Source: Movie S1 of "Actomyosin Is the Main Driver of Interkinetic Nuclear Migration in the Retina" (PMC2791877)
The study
The authors film nuclei in the retinal neuroepithelium of living zebrafish embryos, where each elongated progenitor cell spans from an apical surface to a basal lamina. They track nuclear position along this axis over the cell cycle (interkinetic nuclear migration) and test which parts of the cytoskeleton are involved.

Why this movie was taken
It is the representative control recording, with no inhibitor or morpholino described. Nuclei carry H2B-RFP, a histone label, shown in grey; not every nucleus need be labelled. The caption says two representative nuclei are pseudocoloured; the solid colours are added to mark nuclei to follow and are not another fluorescent marker. A further colour in the last frame is not explained. Single panel, confocal time-lapse, starting at 32 hours postfertilization, one frame every 2 min. The printed clock runs from about 0 h 12 min to 5 h 28 min. No scale bar; the apical and basal sides are not labelled.

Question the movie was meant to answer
How do individual nuclei change position over time in the untreated retinal neuroepithelium?

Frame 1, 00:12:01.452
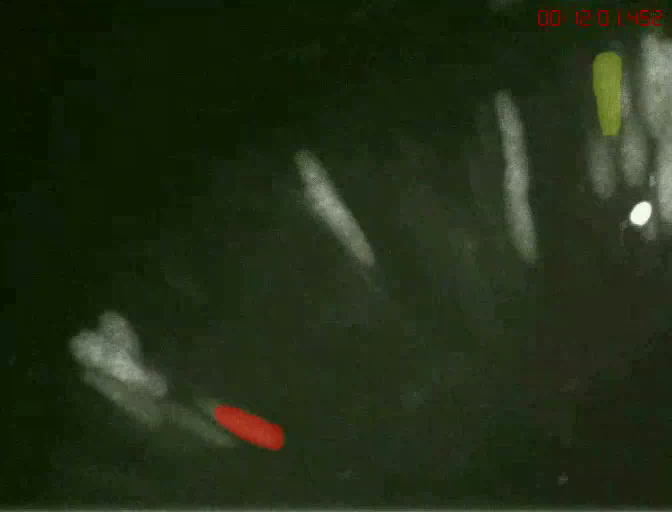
The retinal neuroepithelium at this stage is a sheet of progenitors, each stretched from the apical surface to the basal lamina, with the nucleus occupying only part of that length. Nuclei therefore stack at many depths in what is still a single cell layer. In vertebrate neuroepithelia generally, nuclei move toward the apical surface before mitosis, divide there and drift back during interphase, a cycle in which actomyosin and microtubule motors have both been implicated. This untreated recording sets the baseline for how far, how fast and how steadily nuclei travel.

H2B-RFP reports chromatin in only a scattered subset of cells, so the dark tissue between is probably packed with unlabelled neighbours. Most labelled nuclei are smooth, slender rods, consistent with interphase nuclei squeezed into narrow cells, and their long axes fan around a curve, tracing the apicobasal axes of the bending retina. The convex side is probably apical and the concave side, toward the lens, basal. On that reading, one tracked nucleus starts basal to its neighbours and the other nearer the apical side. A compact, very bright body on the concave side could be a dying cell's condensed chromatin; its position argues against ordinary apical mitosis. Motion cannot be judged yet.

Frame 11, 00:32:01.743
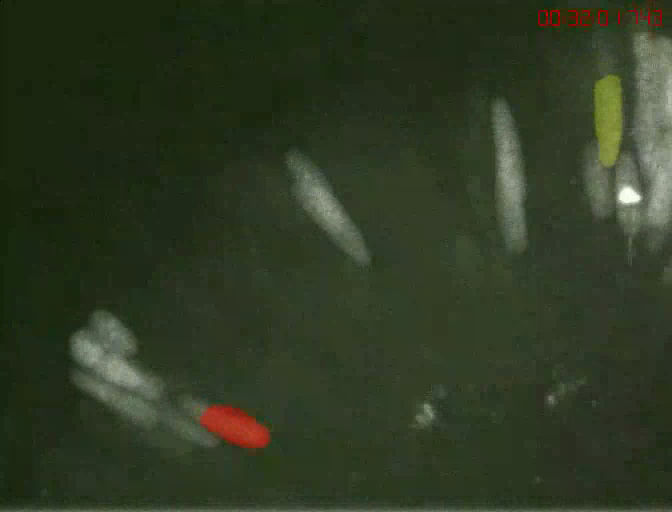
Over these 20 minutes, interphase nuclei shift slowly within their narrow cells, and none shows the fast, directed run or the rounding expected before mitosis. The tracked nucleus that started near the apical side drifts a little over a quarter of its length toward the presumed basal side while staying elongated. Its two close neighbours move the same way, lagging at first, whereas the isolated rod farther along the retina barely moves. That pattern argues against whole-retina drift alone; it probably reflects local crowding, with nuclei pushing or carrying one another, though local tissue bending or individual transport could look similar. The other tracked nucleus makes only a small apical shift, which fluctuates and is partly shared by neighbours, so it is not yet clear migration.

The condensed body changes shape and shifts back and forth, ending over a neighbouring nucleus, so its depth is uncertain. A dying-cell fragment, perhaps handled by a neighbour or phagocyte, still fits.

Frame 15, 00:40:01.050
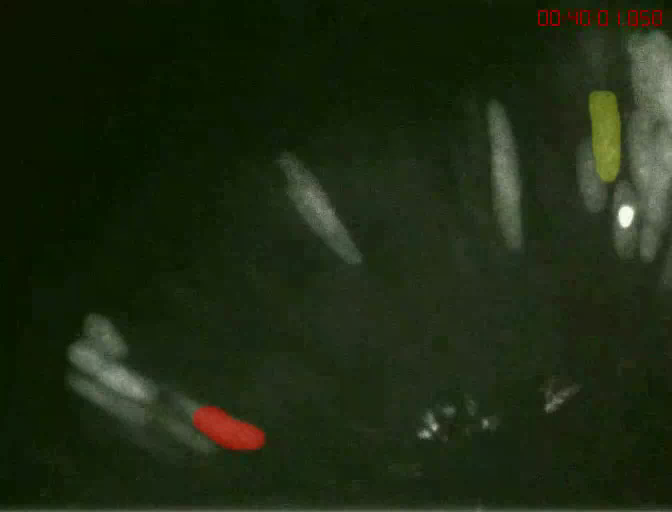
The tracked nucleus that started nearer the presumed apical side keeps moving basally, by about a sixth of its length in 8 minutes, in small uneven steps and without losing its rod shape. The cell just beneath it also shifts its nucleus basally, but the neighbour on the other side stays put or slips slightly back, so the tracked nucleus slides past it. This weakens the idea of a locally moving block: displacement now differs between adjacent cells, though one nucleus could still nudge another along. The tracked nucleus on the other arm of the retina shows no migration of its own, because its small shift matches that of nearby nuclei.

The condensed body behaves differently, jumping apically within 2 minutes, pausing, then returning basally past its start, faster than any interphase nucleus. Such reversals suit a small chromatin fragment, possibly carried by a neighbour or phagocyte, better than cell-cycle migration. No labelled nucleus has rounded up for mitosis.

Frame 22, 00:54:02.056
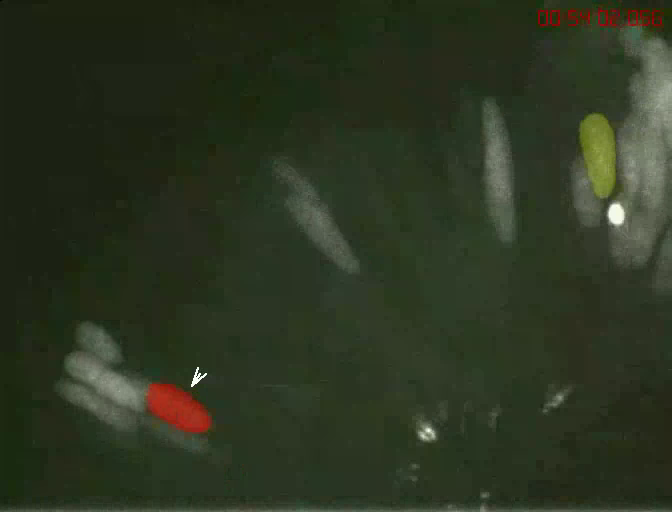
The tracked nucleus that started basal to its neighbours now makes the recording's first clearly directed run, toward the presumed apical side. It barely moves until about 48 minutes, covers nearly two-fifths of its length in 2 minutes and about another quarter in the next 2, then almost stops. Labelled neighbours hardly shift, so tissue drift cannot explain the run and the force probably acts within this cell. The nucleus also becomes somewhat shorter and broader. This could be the start of pre-mitotic migration, driven perhaps by actomyosin contraction or microtubule motors, but it has not rounded up, and H2B-RFP alone reveals neither its cell-cycle phase nor the motor.

The other tracked nucleus creeps basally by about a fifth of its length over the whole 14 minutes, slow and gradual against that burst. The condensed body dims as it travels apically beside it, then returns bright, briefly trailing a thin strand; transport by a neighbour or phagocyte remains plausible.

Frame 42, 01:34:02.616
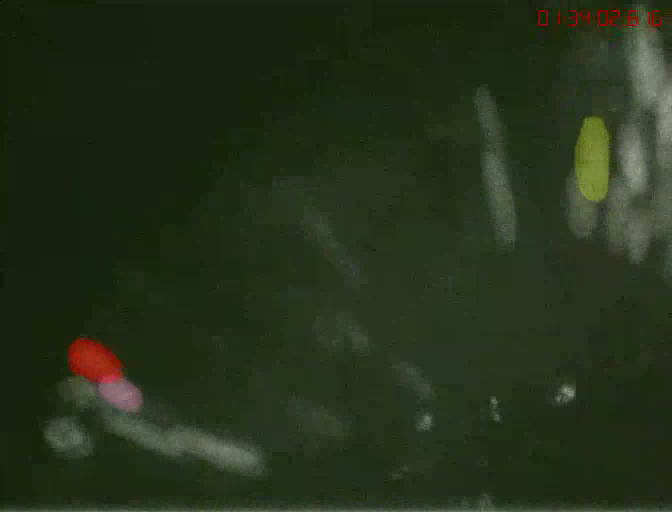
The tracked nucleus finishes its run to the convex edge, rounds up there by about 01:10 and very probably divides, so the earlier burst now reads as pre-mitotic migration. It travels almost one and a half of its own lengths in 20 minutes, then holds position from about 01:14. By 01:22 a compact, bright chromatin mass not covered by the overlay lies against it, and from 01:26 that mass is marked as a second nucleus, most likely its sister.

An unmarked neighbour shows mitosis more directly: its nucleus swells and rounds by 01:14, its chromatin condenses into a bright bar resembling a metaphase plate by 01:20, and separate masses appear by 01:28. Two such events at this edge support it being apical. Another neighbour's elongated nucleus meanwhile slides basally, perhaps making way for the rounding cells, though passive displacement is unproven.

The other tracked nucleus slips basally until about 01:08, returns apically by about a quarter of its length by 01:18 and settles near where it began, so it fluctuates without migrating. The condensed body dims by 01:08 to faint specks that continue apically before fading, so it has probably left the focal plane or broken up.

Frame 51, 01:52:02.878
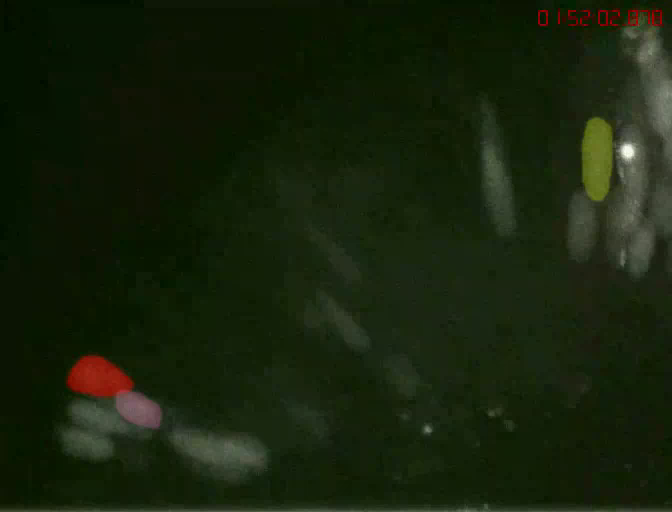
The cells that divided at the apical edge are now returning to interphase, and their nuclei leave it slowly and unequally. The paler marked nucleus, probably one sister, edges basally by about half its length in 18 minutes, far slower than the pre-mitotic run. Its presumed sister stays at the edge, changing shape but making no clear basal progress. The two masses from the unmarked division become smooth ovals aligned with the apicobasal axis, probably as chromatin decondenses and the cells narrow again, and they too shift a little basally. The longer neighbour beneath them looks shorter and broader, perhaps because two nuclei now overlap. Such slow movement could be passive displacement by crowding, though weak active transport is possible.

On the other arm, the tracked nucleus holds its depth while the nucleus just basal to it slips basally by about a third of its length, so neighbours still move independently. A bright, compact body appears beside the tracked nucleus from about 01:44. It could be condensed chromatin from a dying cell, and its link to the earlier body is unknown.

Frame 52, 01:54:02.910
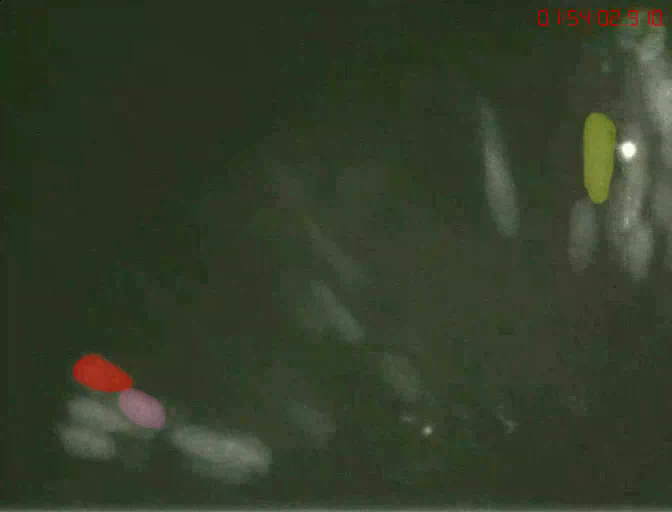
The newly divided cells continue their slow return to interphase, and in these two minutes no nucleus makes a fast run. The presumed sister still at the apical edge looks slimmer, with its apical end slightly withdrawn, which would fit a cell narrowing again after mitosis. The overlay outline makes so small a shape change uncertain, though. The paler sister edges basally by less than a tenth of its length, and part of that shift is shared by nearby nuclei, so this step alone cannot separate its own movement from slight tissue drift. The unmarked pair stays oval near the edge.

On the other arm, the tracked nucleus keeps its depth while the nucleus just beneath it slips basally by about a tenth of its length, extending its earlier independent drift. The bright, compact body stays beside the tracked nucleus, still consistent with condensed chromatin. The tissue-wide brightening is an imaging change, not increased histone label.

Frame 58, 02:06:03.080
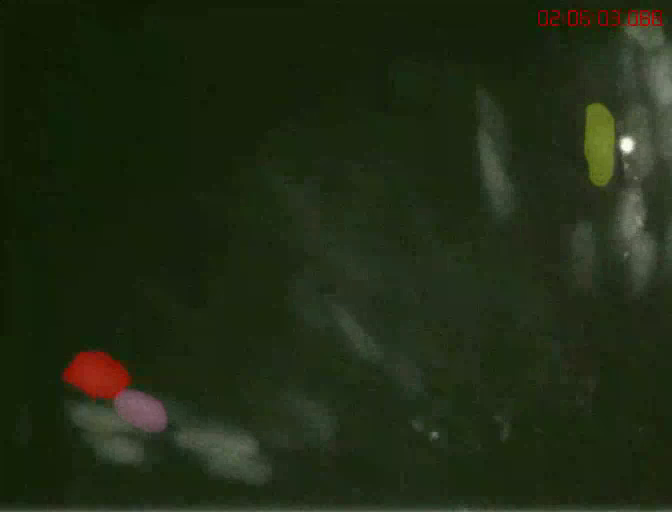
The daughter cells near the apical edge are separating in depth, with one nucleus of the unmarked pair sliding basally by about half its length over some 10 minutes while its presumed sister largely stays. The paler marked nucleus beside them holds its depth, so tissue drift does not explain the move. Crowding could still push the nucleus passively, and its gradual slide lacks the burst of the pre-mitotic run. The marked nucleus at the edge also keeps its depth. Its outline slims and broadens between frames, and at 01:58, when it is narrow, a labelled neighbour shows beside it, so the broad shape probably covers two nuclei. The longer body beneath resolves into two offset ovals, supporting overlapping nuclei.

On the other arm, the tracked nucleus shifts slightly apically, but the isolated rod shifts similarly, so this is not clearly its own migration. The nucleus below slips basally by about a third of its length, opening a gap. The condensed body wavers without net travel; small specks beside it would fit chromatin fragments from a dying cell.

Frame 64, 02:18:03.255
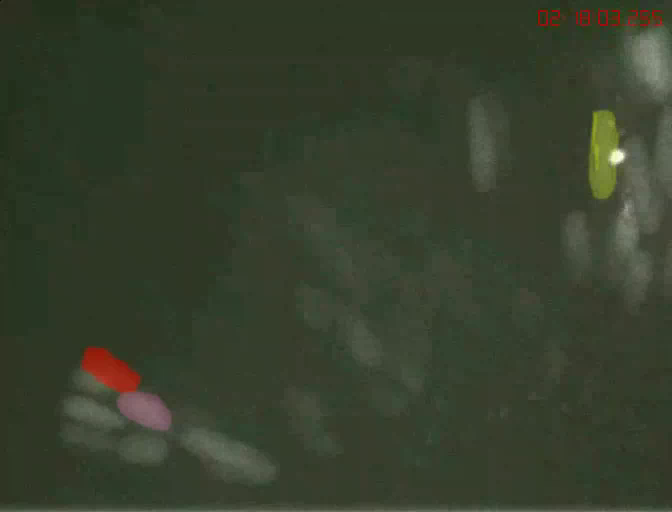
On the far arm, the isolated nucleus creeps apically by about a third of its length in 12 minutes and ends as a shorter rod, although a fainter nucleus overlapping its apical end makes its exact length uncertain. The tracked nucleus beside it drifts basally by about an eighth of its length, mostly after 02:12, and the nucleus just beneath that one edges apically. Such opposing movements argue against tissue drift; crowding could explain the small ones, while the isolated nucleus may be moving under its own transport. The condensed body intermittently elongates, then becomes compact again.

At the apical edge, both marked sisters hold their depth. The edge sister looks slimmer from about 02:12, but the narrower overlay exposes a labelled nucleus beside it that the broad outline had covered, so neither narrowing nor departure from the edge is shown. One unmarked daughter slides basally by nearly half its length and nuclei separate behind it, so movement remains cell by cell. The longer body beneath now looks like one smooth rod, as two overlapping nuclei could when they line up.

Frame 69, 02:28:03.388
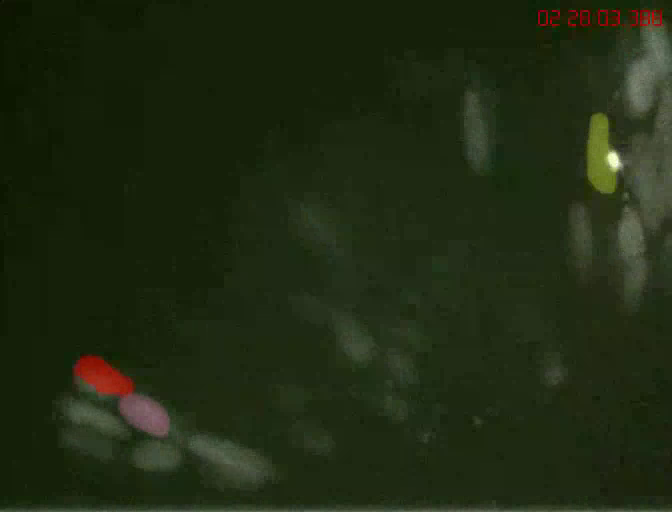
The new daughter cells go on moving their nuclei separately, slowly and without reaching a steady basal run. The most basal unmarked daughter slides gradually away from the apical edge by about a quarter of its length, while the long nucleus ahead shifts less and the paler marked sister nearly holds its depth. The marked sister at the edge also stays, wavering by only a few percent of its length.

On the other arm, the tracked nucleus makes no clear migration of its own, since its small apical shift around 02:24 is shared by the isolated rod. A nucleus apical to it instead slips basally by roughly a third of its length. The tracked nucleus becomes pear-shaped, narrower apically, by 02:26, perhaps squeezed by neighbours, though the overlay outline limits certainty. The condensed body moves back and forth along it, unlike a nucleus migrating steadily. No labelled nucleus rounds up for mitosis.

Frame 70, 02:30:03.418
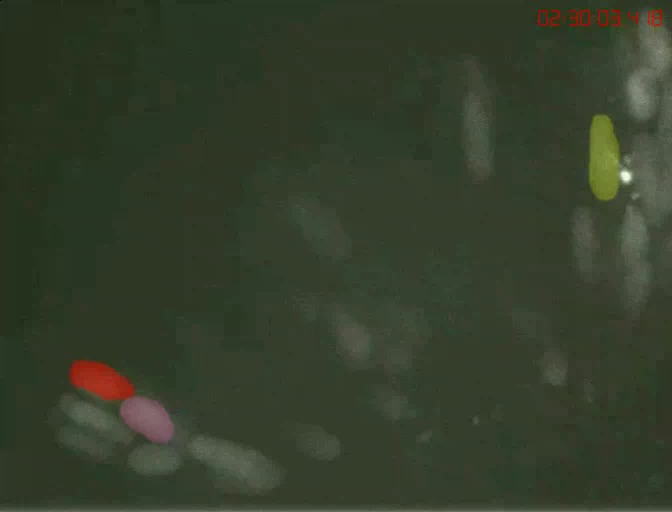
The interphase nuclei hold their depths over these two minutes, and none makes a directed run or rounds up for mitosis. On the far arm, the tracked nucleus, the one beneath it and the isolated rod all shift basally by a similar small amount, best explained by slight tissue drift. The tracked nucleus looks like a fuller rod, but its hand-added outline varies from frame to frame, so this does not show that the nucleus itself changed shape.

The condensed body moves more than the nuclei around it, travelling basally by about a fifth of the tracked nucleus's length and separating from its flank. It is now compact, with faint specks on either side, which suits fragmented chromatin from a dying cell, perhaps moved by a neighbour or phagocyte, though neither is labelled.

At the apical edge, the marked sister remains in place and the paler sister and unmarked daughters barely shift, so basal return is still slow and intermittent.

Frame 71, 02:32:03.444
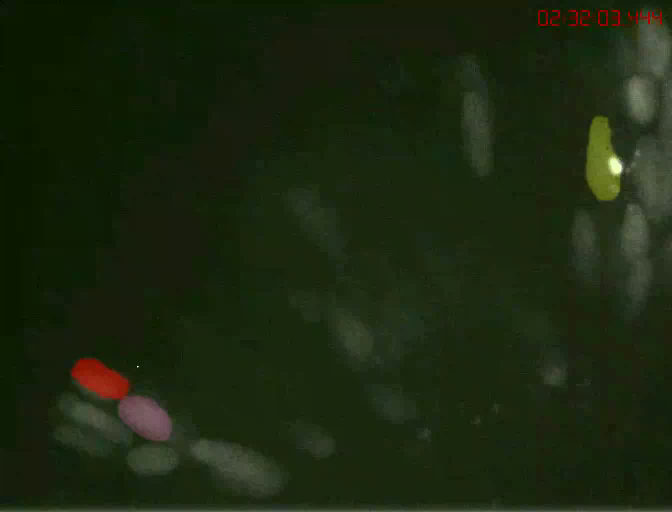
The interphase nuclei again hold their depths, while the condensed body reverses direction. It moves apically by about an eighth of the tracked nucleus's length and sideways onto that nucleus's flank, undoing much of its last basal step. Small specks now trail from it toward the neighbouring cells, and another lies over the nucleus's basal end. Reversals this quick still fit chromatin debris from a dying cell. A neighbouring epithelial cell is a likelier handler than a microglial precursor, because at 32-36 hours those cells lie mostly between retina and lens and enter retinal tissue only from about 42 hours (PMC8651297). Overlap in the image does not show that the tracked cell has engulfed it.

The tracked nucleus looks pear-shaped again, narrower apically, with both ends almost fixed. Local pressure could do this, but so could the hand-added overlay.

At the apical edge, the paler sister and unmarked daughters shift together by only a few percent of a nuclear length, probably slight drift. No basal return resumes and no labelled nucleus rounds up.

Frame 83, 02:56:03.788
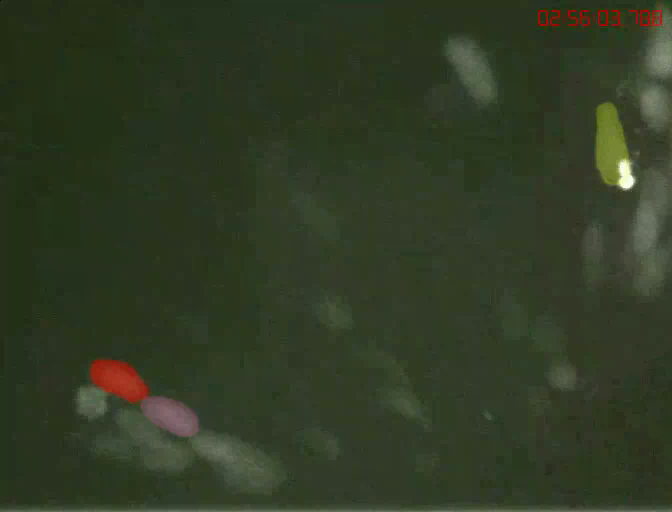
A cell at the apical edge appears to enter mitosis beside the marked sister. Its nucleus comes into view by about 02:36 at the apical end of an unmarked daughter, broadens and turns mottled by 02:44, and by 02:56 its chromatin is drawn into a compact, lumpy ball, consistent with prophase giving way to prometaphase. It is probably another nucleus moving into the focal plane, because a daughter born about 80 minutes ago would be early to divide again; the unmarked daughter beside it slips basally as it swells.

Both marked sisters now move basally, the paler by about two-fifths of its length and the edge sister by about a quarter, mostly after 02:44. The long nucleus ahead hardly moves and the gap to it closes, so drift alone does not explain this. Crowding by the rounding cell may help push them.

On the other arm, the isolated rod travels apically by about two-thirds of its length and shortens, fastest between 02:34 and 02:42, then more slowly. It may be approaching mitosis. The tracked nucleus creeps apically by about a fifth of its length. The condensed body stays on its flank, ending as two lobes.

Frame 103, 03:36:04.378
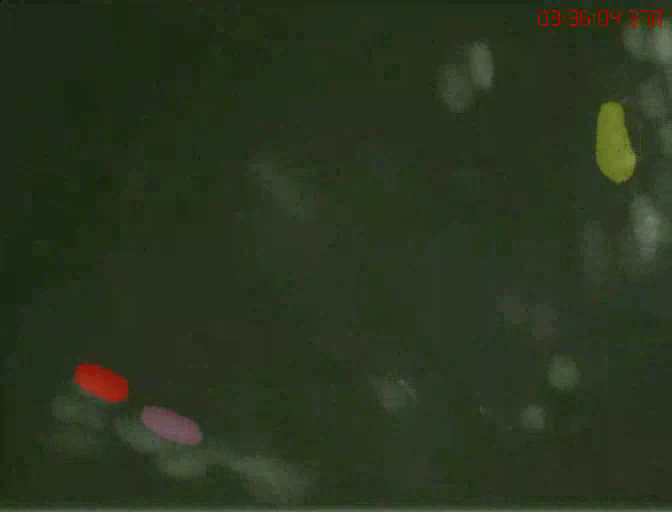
The isolated cell completes mitosis, so its earlier apical run and shortening now read as pre-mitotic migration. Its nucleus broadens by 03:02, condenses into lumpy chromatin by 03:10, forms a metaphase-like bar by 03:16 and separates into two bright masses by 03:18, which move wider apart over the next 2 minutes. The plate lies roughly along the apicobasal axis and the masses part across it, leaving the daughters side by side in the epithelium. By 03:30 they are paler ovals, probably decondensing.

The suspected mitotic neighbour of the marked sisters stays compact and bright until 03:02. By 03:08 two fainter bodies lie there, one emerging from beneath the edge sister's overlay, so it probably divided, although no anaphase is seen. The edge sister ends about a quarter of its length more apical. The paler one slips apically, then moves basally by over a third of its length in 6 minutes after 03:30, opening a gap. The long nucleus ahead continues basally. These opposing moves argue against drift and fit crowding.

The other tracked nucleus holds its depth. The condensed body dims by 03:30 and vanishes by 03:36, through clearance, loss of focus or concealment by the overlay.

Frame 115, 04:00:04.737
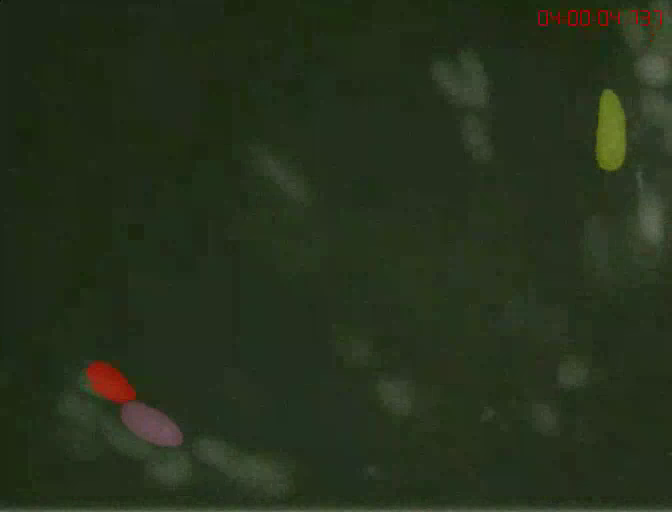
The daughters of the isolated cell no longer lie side by side: one nucleus slides basally by about its own length, mostly between 03:40 and 03:56, and slims into a rod. It moves gradually, without the burst seen before mitosis, and the tracked nucleus on that arm does not share its displacement, so drift alone cannot explain it. This fits basal return after division, whether passive or weakly driven. Two bodies remain apically, so another nucleus has probably entered the focal plane and which daughter moved is uncertain.

The tracked nucleus slips basally by 03:44, then returns slightly beyond its start and narrows, a fluctuation rather than migration. Small bright specks near its basal neighbour could be remaining chromatin debris.

On the other arm, the paler sister steps basally by about a quarter of its length by 03:38, then loses about half its length after 03:44, moving apically until it abuts the edge sister, which shifts slightly basally. Nuclei beneath also move apically, so much of the reversal is probably shared packing movement. The long nucleus resolves into two ovals, supporting two overlapping nuclei.

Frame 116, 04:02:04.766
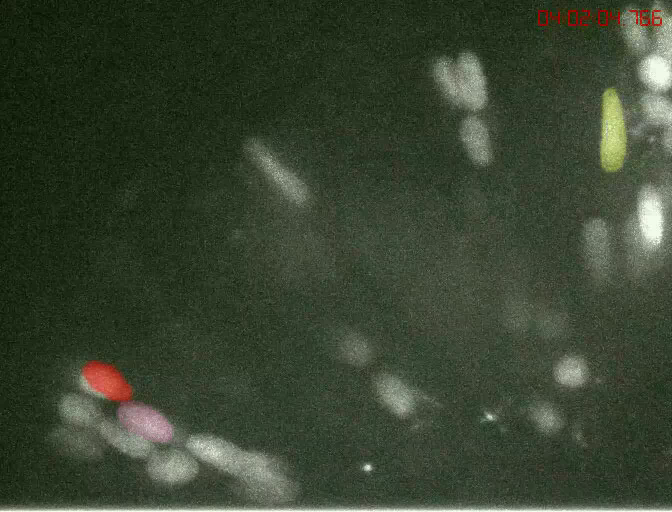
The progenitors mostly hold their nuclei in place over these two minutes, so basal return remains slow and intermittent. Both marked sisters edge apically by about a tenth of a nuclear length or less, and the long pair of nuclei ahead shifts similarly, which points to shared packing movement or slight drift. The whole field brightens, an imaging change rather than a gain of histone label, and the nuclei are easier to separate: two ovals meet apically where the isolated cell divided, with a third nucleus just basal to them. That supports another nucleus having entered the plane, but not which daughter moved. A slim rod near the convex edge, midway between the two arms, also becomes clear; it is an elongated interphase nucleus with its axis along the apicobasal direction.

The tracked nucleus looks slightly slimmer with its ends nearly fixed, so it is not migrating. The fine strand above its basal neighbour is no longer evident, while faint specks lie along the tracked nucleus's flank, probably residual chromatin debris.

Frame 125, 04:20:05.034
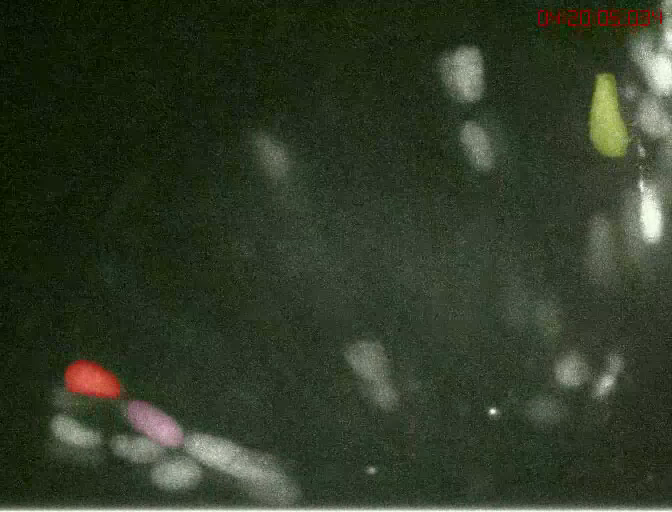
The slim nucleus midway between the two arms begins to shift toward the convex, apical edge. Its centre advances by about a quarter of its former length, mostly between 04:10 and 04:18, and the nucleus shortens by about a third as its basal end draws up. This could be the start of pre-mitotic migration, though tilting out of the focal plane would also shorten it.

Elsewhere interphase nuclei still move singly and slowly. The tracked nucleus creeps apically by about a sixth of its length, nearly all before 04:12, then stalls and broadens at its basal end. Its basal neighbour stays almost fixed and the rod below the isolated cell's division site slips slightly basally, arguing against drift. Crowding or weak transport within the cell could explain so small a step.

The edge sister moves apically by about a quarter of its length, while the paler one edges apically, then shifts basally mostly after 04:16. Basal return therefore remains reversible and unsynchronised, even between probable sisters.

A beaded strand reappears between the tracked nucleus and its basal neighbour, and a compact, bright body shows on the concave side at 04:18, then pales; both are consistent with chromatin debris.

